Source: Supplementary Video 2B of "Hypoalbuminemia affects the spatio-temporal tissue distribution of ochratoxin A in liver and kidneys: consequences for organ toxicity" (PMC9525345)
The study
The authors use two-photon intravital imaging in livers and kidneys of anaesthetised mice to test how the level of serum albumin influences the tissue distribution of ochratoxin A (OTA), an auto-fluorescent mycotoxin that binds strongly to albumin. They compare wild-type, heterozygous and homozygous albumin-knockout mice.

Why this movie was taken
It is one of three kidney movies, one per genotype; from the file order this is the heterozygous knockout, which has reduced serum albumin. Blue is OTA, seen by its own fluorescence; red is TMRE, a mitochondrial membrane potential marker given about 10 min before recording to show tissue morphology. OTA (5 mg/kg) was injected as a bolus into the tail vein within about 20 s after recording began; the first few frames serve to show basal tissue auto-fluorescence. The compartments analysed are the inter-tubular capillaries, the tubular lumen and the TMRE-positive tubular epithelial cells. Single panel; the printed clock runs from 0.00 to 30.23 min. Scale bar 50 µm.

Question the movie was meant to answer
In which kidney compartments does the OTA signal change after injection, when, how strongly and for how long?

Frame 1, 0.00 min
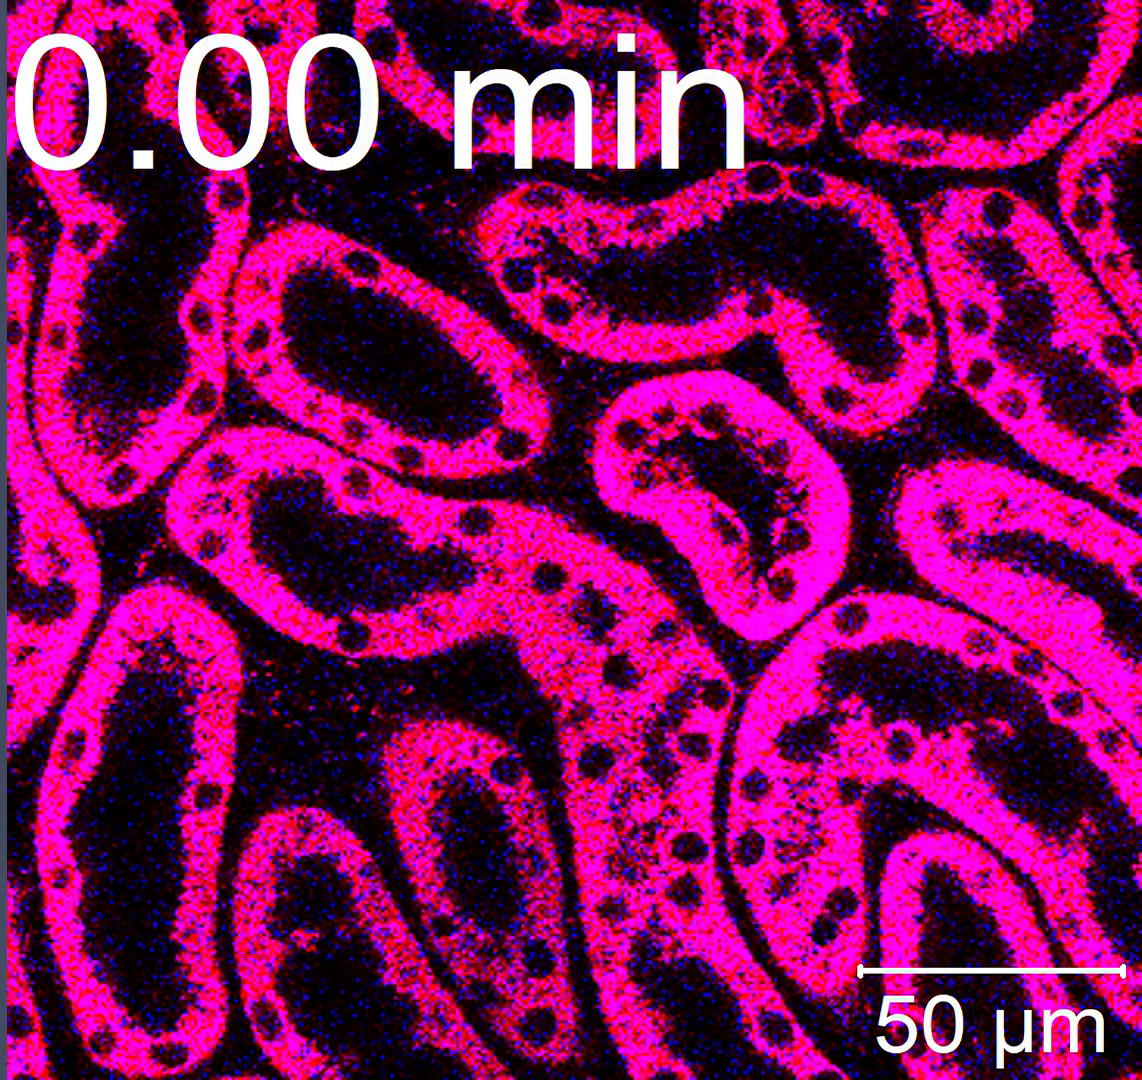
This is the superficial cortex of a living mouse kidney, where looping tubules lie beside inter-tubular capillaries. Blood in those capillaries meets the basal side of a single-layered epithelium, whose apical side faces the urinary lumen. TMRE accumulates in energised mitochondria, so it fills the cytoplasm and leaves nuclei as dark discs; the strong, continuous signal shows that the epithelium is polarised and metabolically active. Most profiles are probably proximal tubules. The compact, curved one near the centre has dense basal TMRE and nuclei pushed toward the lumen, which suggests a distal segment.

OTA has not arrived yet. Its channel already carries signal in the epithelial cytoplasm, overlapping TMRE, and this is endogenous autofluorescence, probably largely mitochondrial NAD(P)H. Capillaries and lumens hold only sparse speckle, so they offer the cleanest background for detecting the toxin, whereas uptake into cells must be judged as a rise above this baseline. The lumens are open, consistent with ongoing filtrate flow.

The bolus will test how reduced albumin affects OTA handling. Albumin-bound toxin is largely held back at the glomerulus, while free toxin can be filtered; from other work, proximal cells also take OTA up basolaterally through organic anion transporters. The order in which capillary, epithelium and lumen brighten should help separate these routes.

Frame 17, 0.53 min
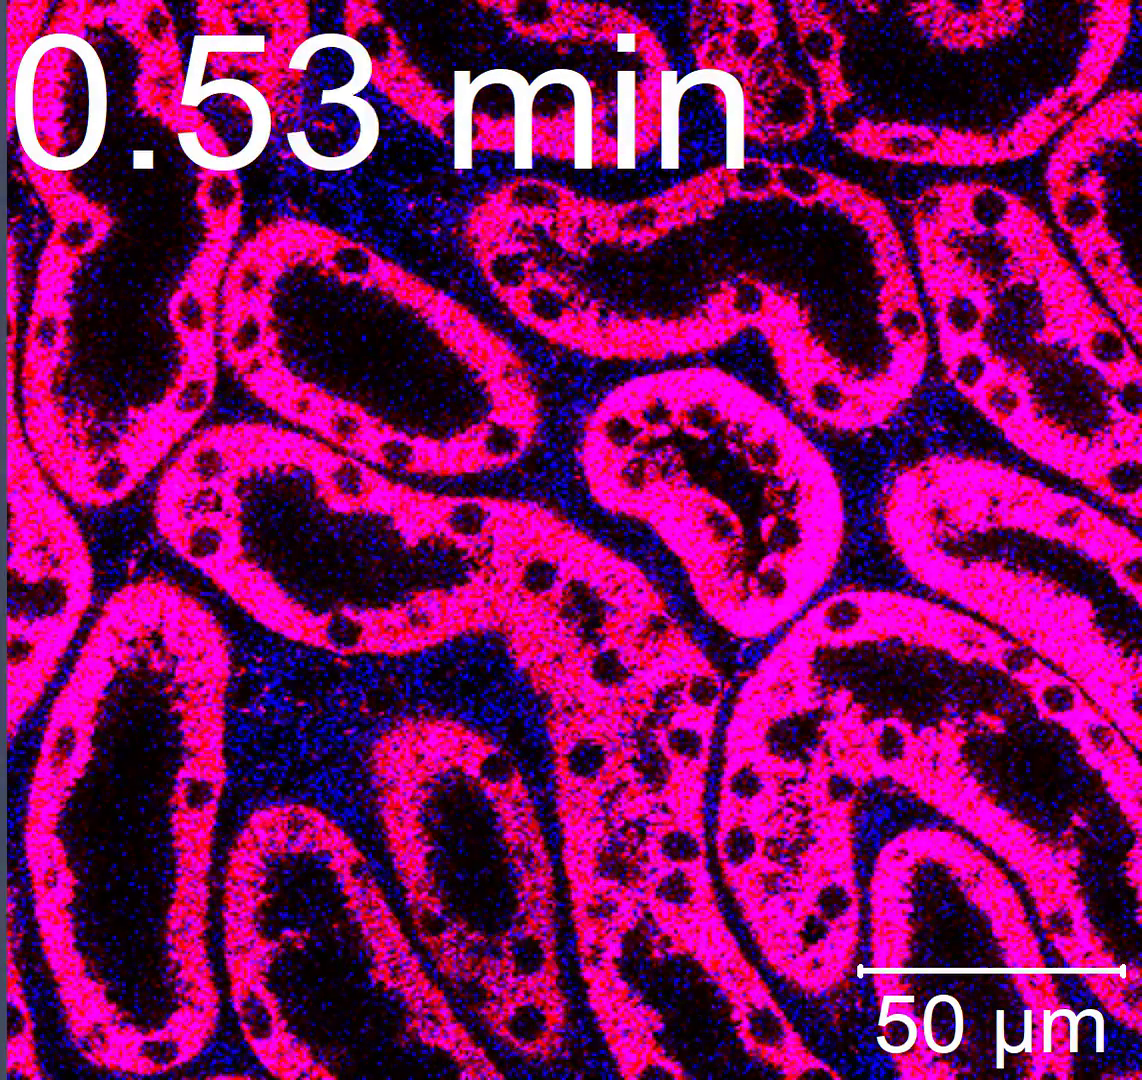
OTA has reached the cortex through the blood. The inter-tubular capillaries are still dark at 0.27 min, carry toxin by 0.37 min, and have filled across the field by 0.43 min. Such a rapid, nearly synchronous rise is what perfusion delivers, and it shows that the peritubular network is flowing. By 0.53 min several of the wider vessels have lost about a fifth of that gain, probably because the crest of the bolus is passing and mixing into the circulation; the widest vascular space does not dip, so this is not yet clearance.

The narrow cleft between two adjacent tubules stays dark until 0.47 min and then fills within a few seconds, 6–8 seconds behind the wide vessels. So abrupt a step fits slower arrival of blood in a thin capillary better than gradual leakage into the interstitium, although the fenestrated wall would allow both.

The lumens gain only a trace, a few percent of the capillary rise and at the same moment, so stray light from neighbouring vessels explains it as well as filtrate does. The epithelium shows no clear rise above its autofluorescence. OTA now lies on the basal side of the cells, where transporters could take it up. TMRE is retained, so mitochondria stay energised.

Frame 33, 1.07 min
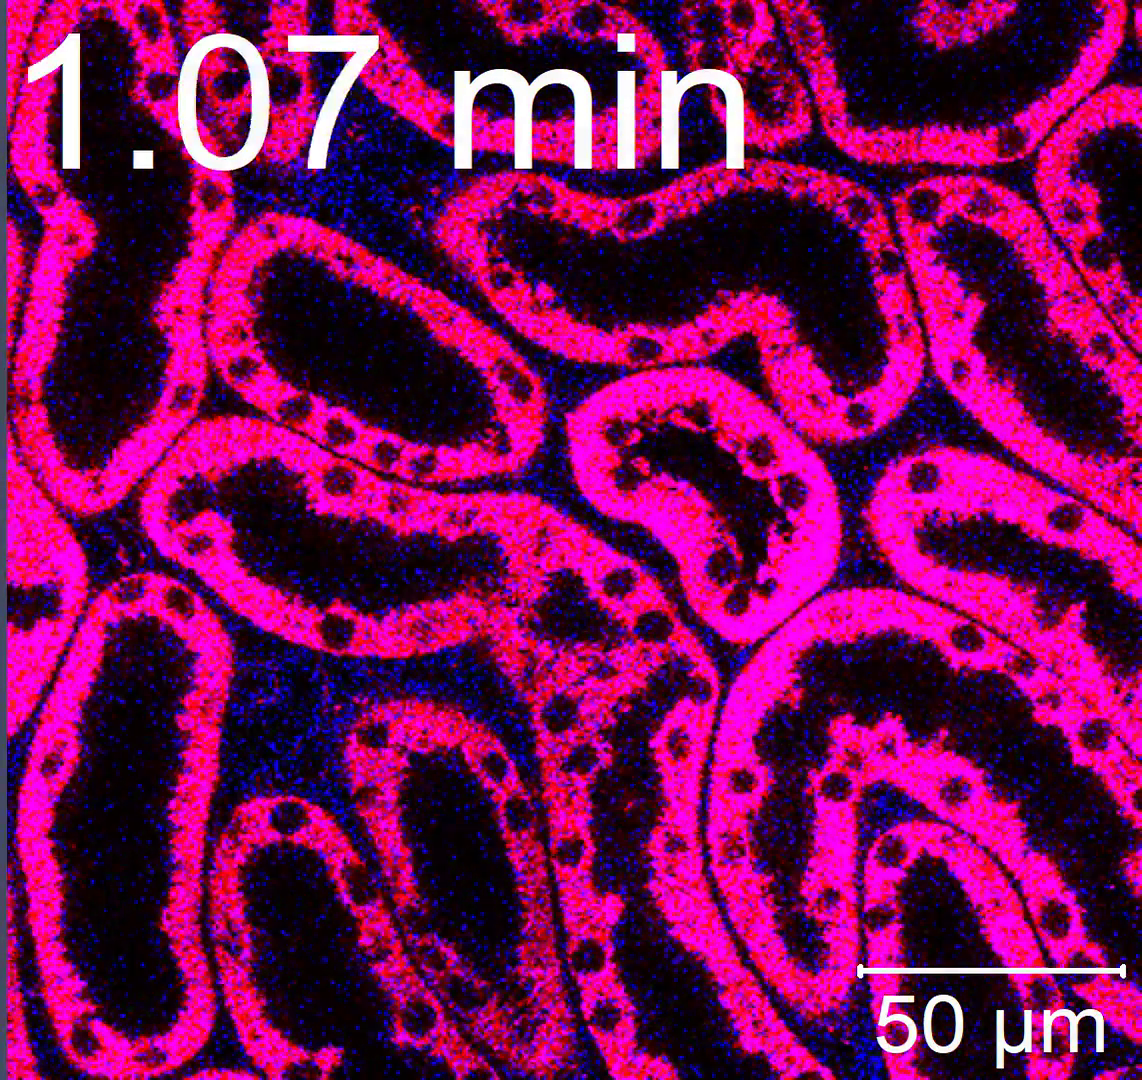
OTA remains mainly in the blood half a minute after its arrival, with no clear transfer yet into cells or urine. After the early dip the inter-tubular capillaries hold a steady signal from about 0.57 to 0.80 min and still stand above the lumens at 1.07 min, so toxin continues to circulate through the peritubular network. Binding to the remaining albumin probably helps keep it there.

Between 0.80 and 0.90 min the tissue shifted relative to the imaging plane: different nuclei appear in many tubules at once, and the tubule cut through its wall now exposes its lumen. The wider lumens and narrower vessels are therefore not evidence of a surge in filtrate or of vasoconstriction. Capillaries, lumens and epithelium all lose some OTA-channel signal at this same step, and the capillaries keep almost the same margin over the lumens. The dimming of the vessels is thus mostly optical, and plasma OTA itself probably changed little.

Lumens still hold only sparse OTA speckle, so filtration into urine is not yet demonstrable. The epithelium retains TMRE without an obvious OTA gain; low-level uptake could be hidden by autofluorescence.

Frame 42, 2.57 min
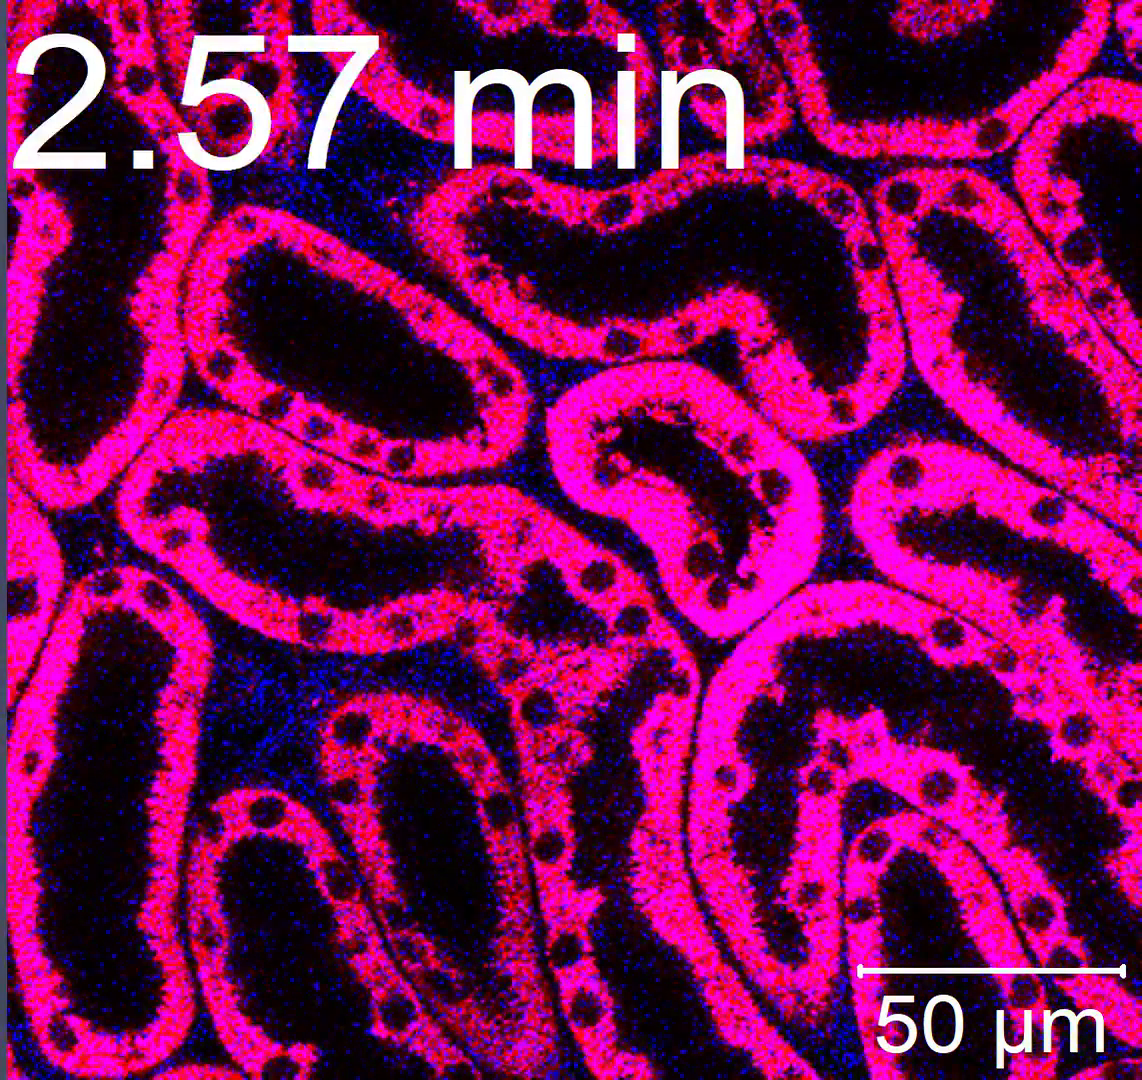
OTA has settled into a circulating phase: plasma keeps carrying it past the tubules, with no visible transfer into urine. The inter-tubular capillaries stay above the lumens from 1.07 to 2.57 min without a clear further fall, so the earlier dimming was more likely first-pass mixing and the change of section than rapid clearance. Faint oblique streaks in the wide vessel between tubules change from frame to frame. They are probably moving red cells that exclude the toxin, which would place OTA in flowing plasma.

The lumens still hold only sparse speckle. In other work, filtrate crosses the proximal tubule within tens of seconds, so two minutes of delivery should have revealed a large filtered load. Residual albumin therefore probably still limits filtration, though dilute or reabsorbed toxin could escape detection.

The epithelium shows no OTA gain separable from autofluorescence, and its retained TMRE gives no sign of early mitochondrial depolarisation. The slightly altered nuclear profiles by 2.57 min reflect a small tissue shift.

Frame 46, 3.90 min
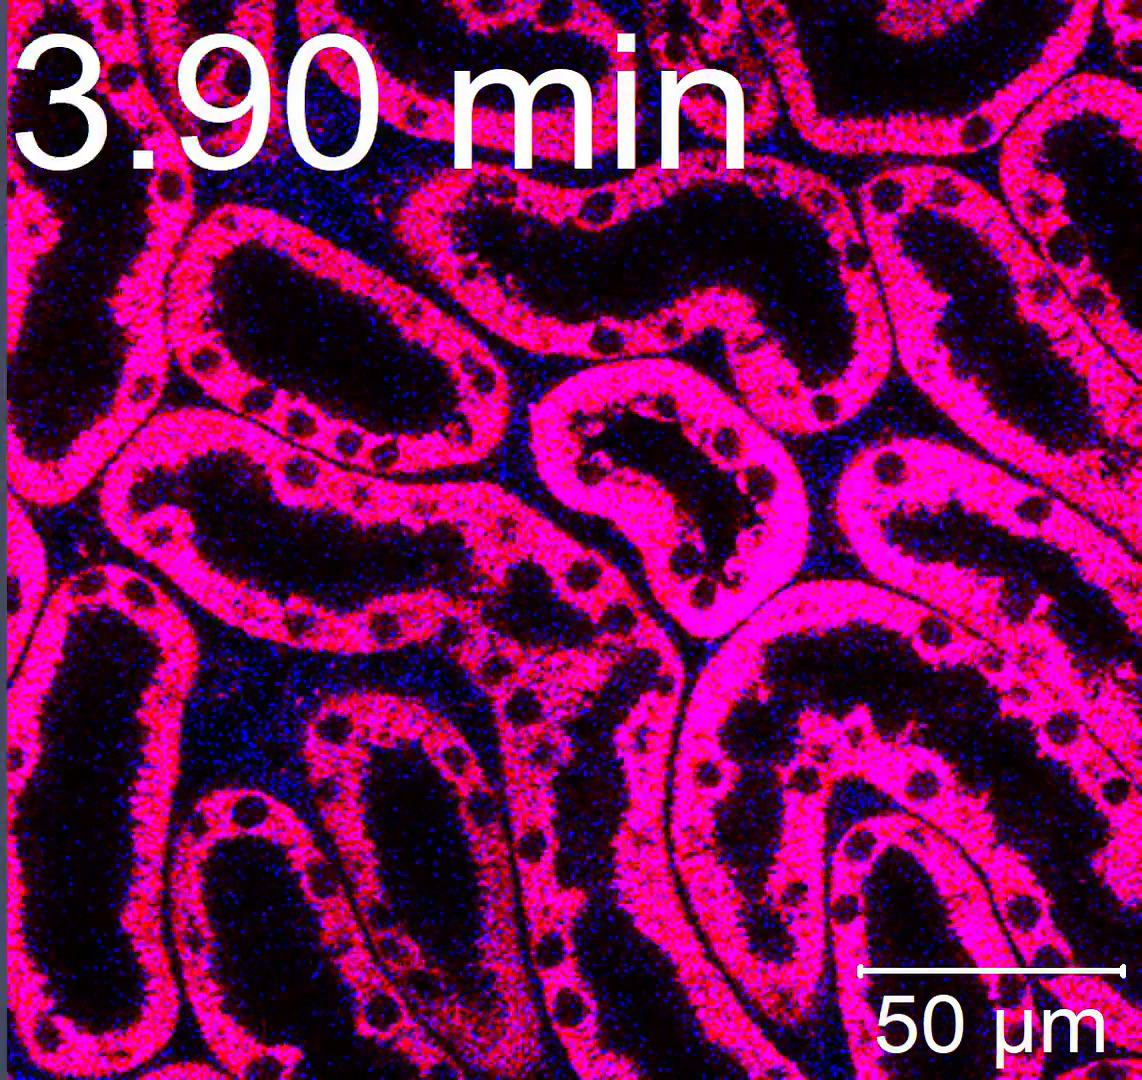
The kidney remains in the circulating phase: blood still carries OTA past the tubules, and neither urine nor epithelium shows a clear gain. The inter-tubular capillaries stay above the lumens through 3.90 min. They look slightly dimmer than at 2.57 min, but the fall is close to frame-to-frame variation, so any plasma decline is slow compared with the first-pass drop. This fits a reservoir of OTA bound to the remaining albumin, probably being drawn down gradually by other organs as well.

Small TMRE-positive spots in the wide vascular space keep their places relative to the tubules, as they have since the section changed near 0.9 min, and a thin TMRE-positive line continues to cross the space. Flowing blood cells would not persist like this. They are probably mitochondria in endothelial or interstitial cells, with the line marking a wall between adjoining capillaries.

The lumens hold only sparse OTA speckle and remain open. Epithelial signal fluctuates without a sustained rise, so slow uptake is still hidden by autofluorescence, and retained TMRE shows that mitochondria remain energised.

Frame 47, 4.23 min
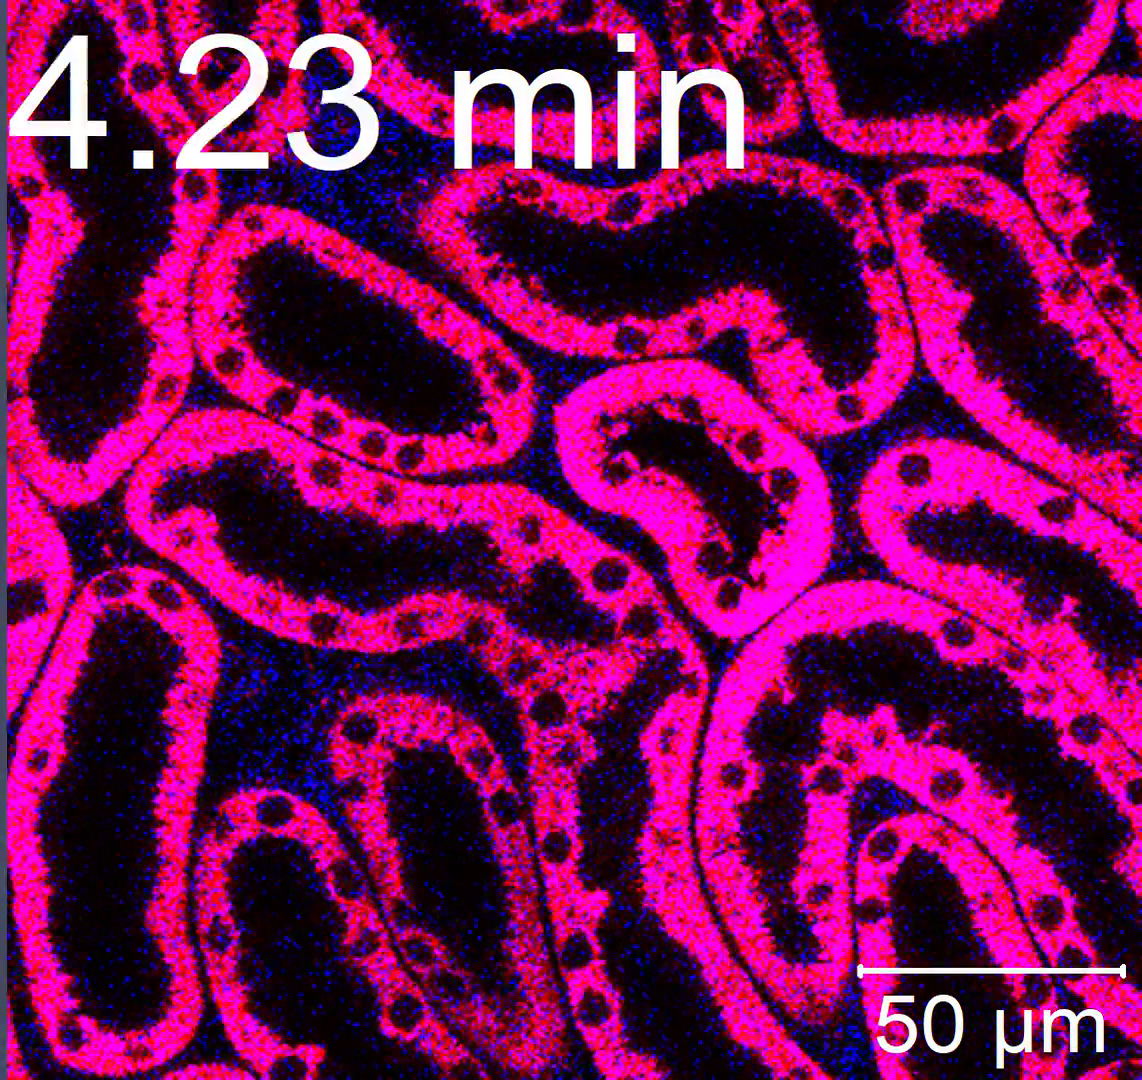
The kidney stays in the same circulating phase, with no compartment visibly gaining or losing OTA over these 20 seconds. The whole cortex slid sideways by about 4–5 µm, but the same nuclei, lumens and tubule junctions keep their arrangement. The jump runs opposite to the steady drift of the preceding minutes and undoes most of it, so it was probably a re-centring of the field or a sudden settling of the organ. It is not breathing, and it is not a change in tubule shape or vessel calibre.

Because the section is preserved, the compartments can be compared directly. The inter-tubular capillaries still carry OTA above the lumens at similar strength, which supports a slow plasma decline with toxin still being supplied to the basal side of the epithelium. The lumens remain open with only sparse speckle, so no filtered load has become detectable. Epithelial signal shows no separable rise, and TMRE is retained, so any uptake so far is too small to see above autofluorescence and has not visibly depolarised mitochondria.

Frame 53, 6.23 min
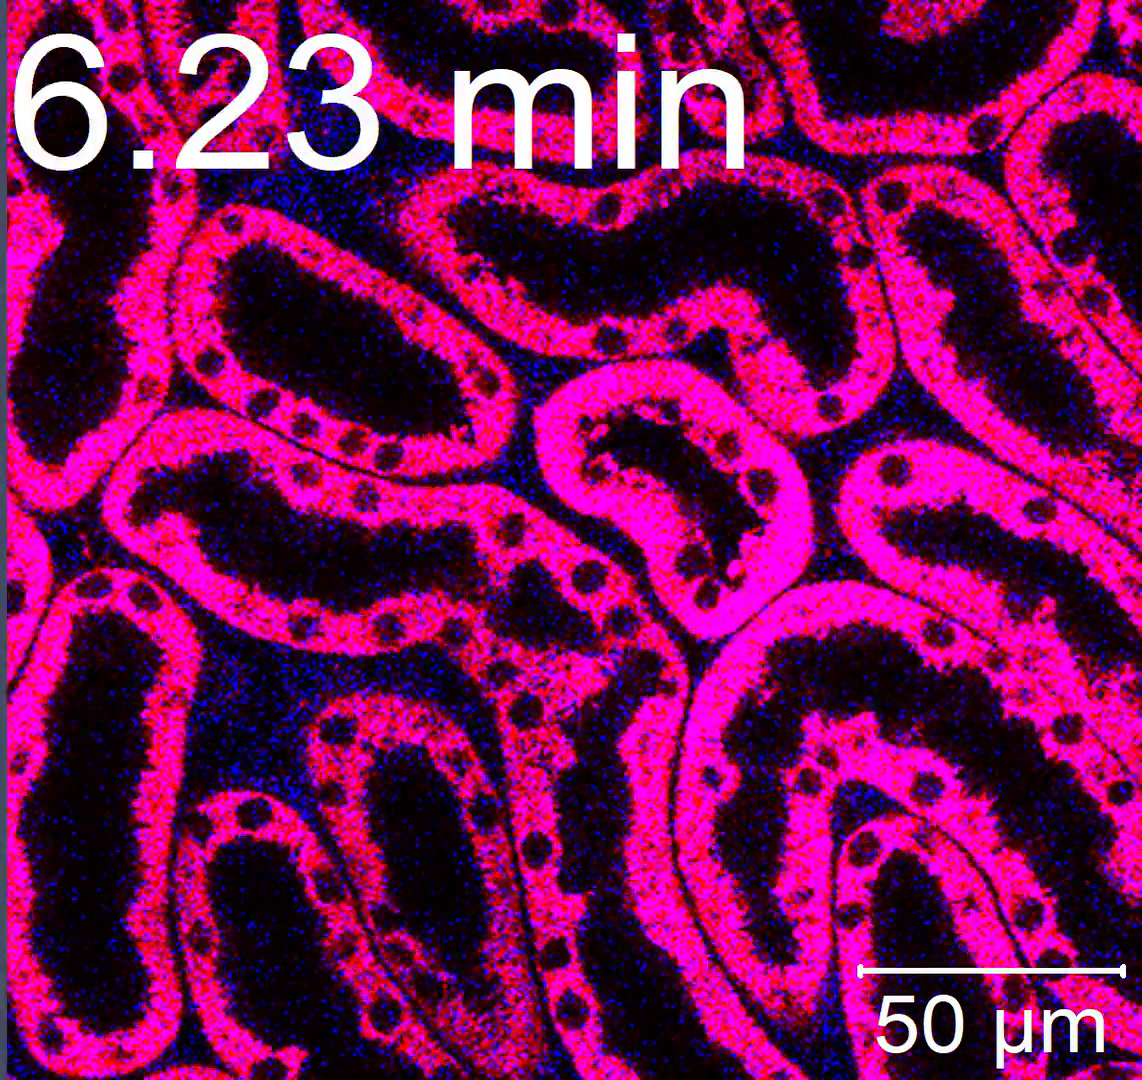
The kidney is still in the circulating phase: six minutes after recording began, plasma is still delivering OTA to the basal side of the tubules. The inter-tubular capillaries stay above most open lumens throughout, perhaps slightly weaker than at 4.23 min, but the difference is near frame-to-frame noise. Such slow change fits an albumin-bound pool that is still buffered against filtration and uptake in this heterozygote.

The lumens show no sustained rise. The narrower, ragged-edged ones carry a little more OTA-channel speckle than the wide, smooth ones, but they already did at 4.23 min. This probably reflects brush border, which lacks mitochondria and so looks dark for TMRE, or adjoining cytoplasm in the section, although dilute filtrate cannot be excluded. The epithelium keeps its TMRE and shows no separable OTA gain.

The tissue moved gradually by about 4 µm, which favours slow drift over breathing. Small changes in nuclear profiles and the apical edge of the compact central tubule probably reflect a slight depth change, not cell shedding.

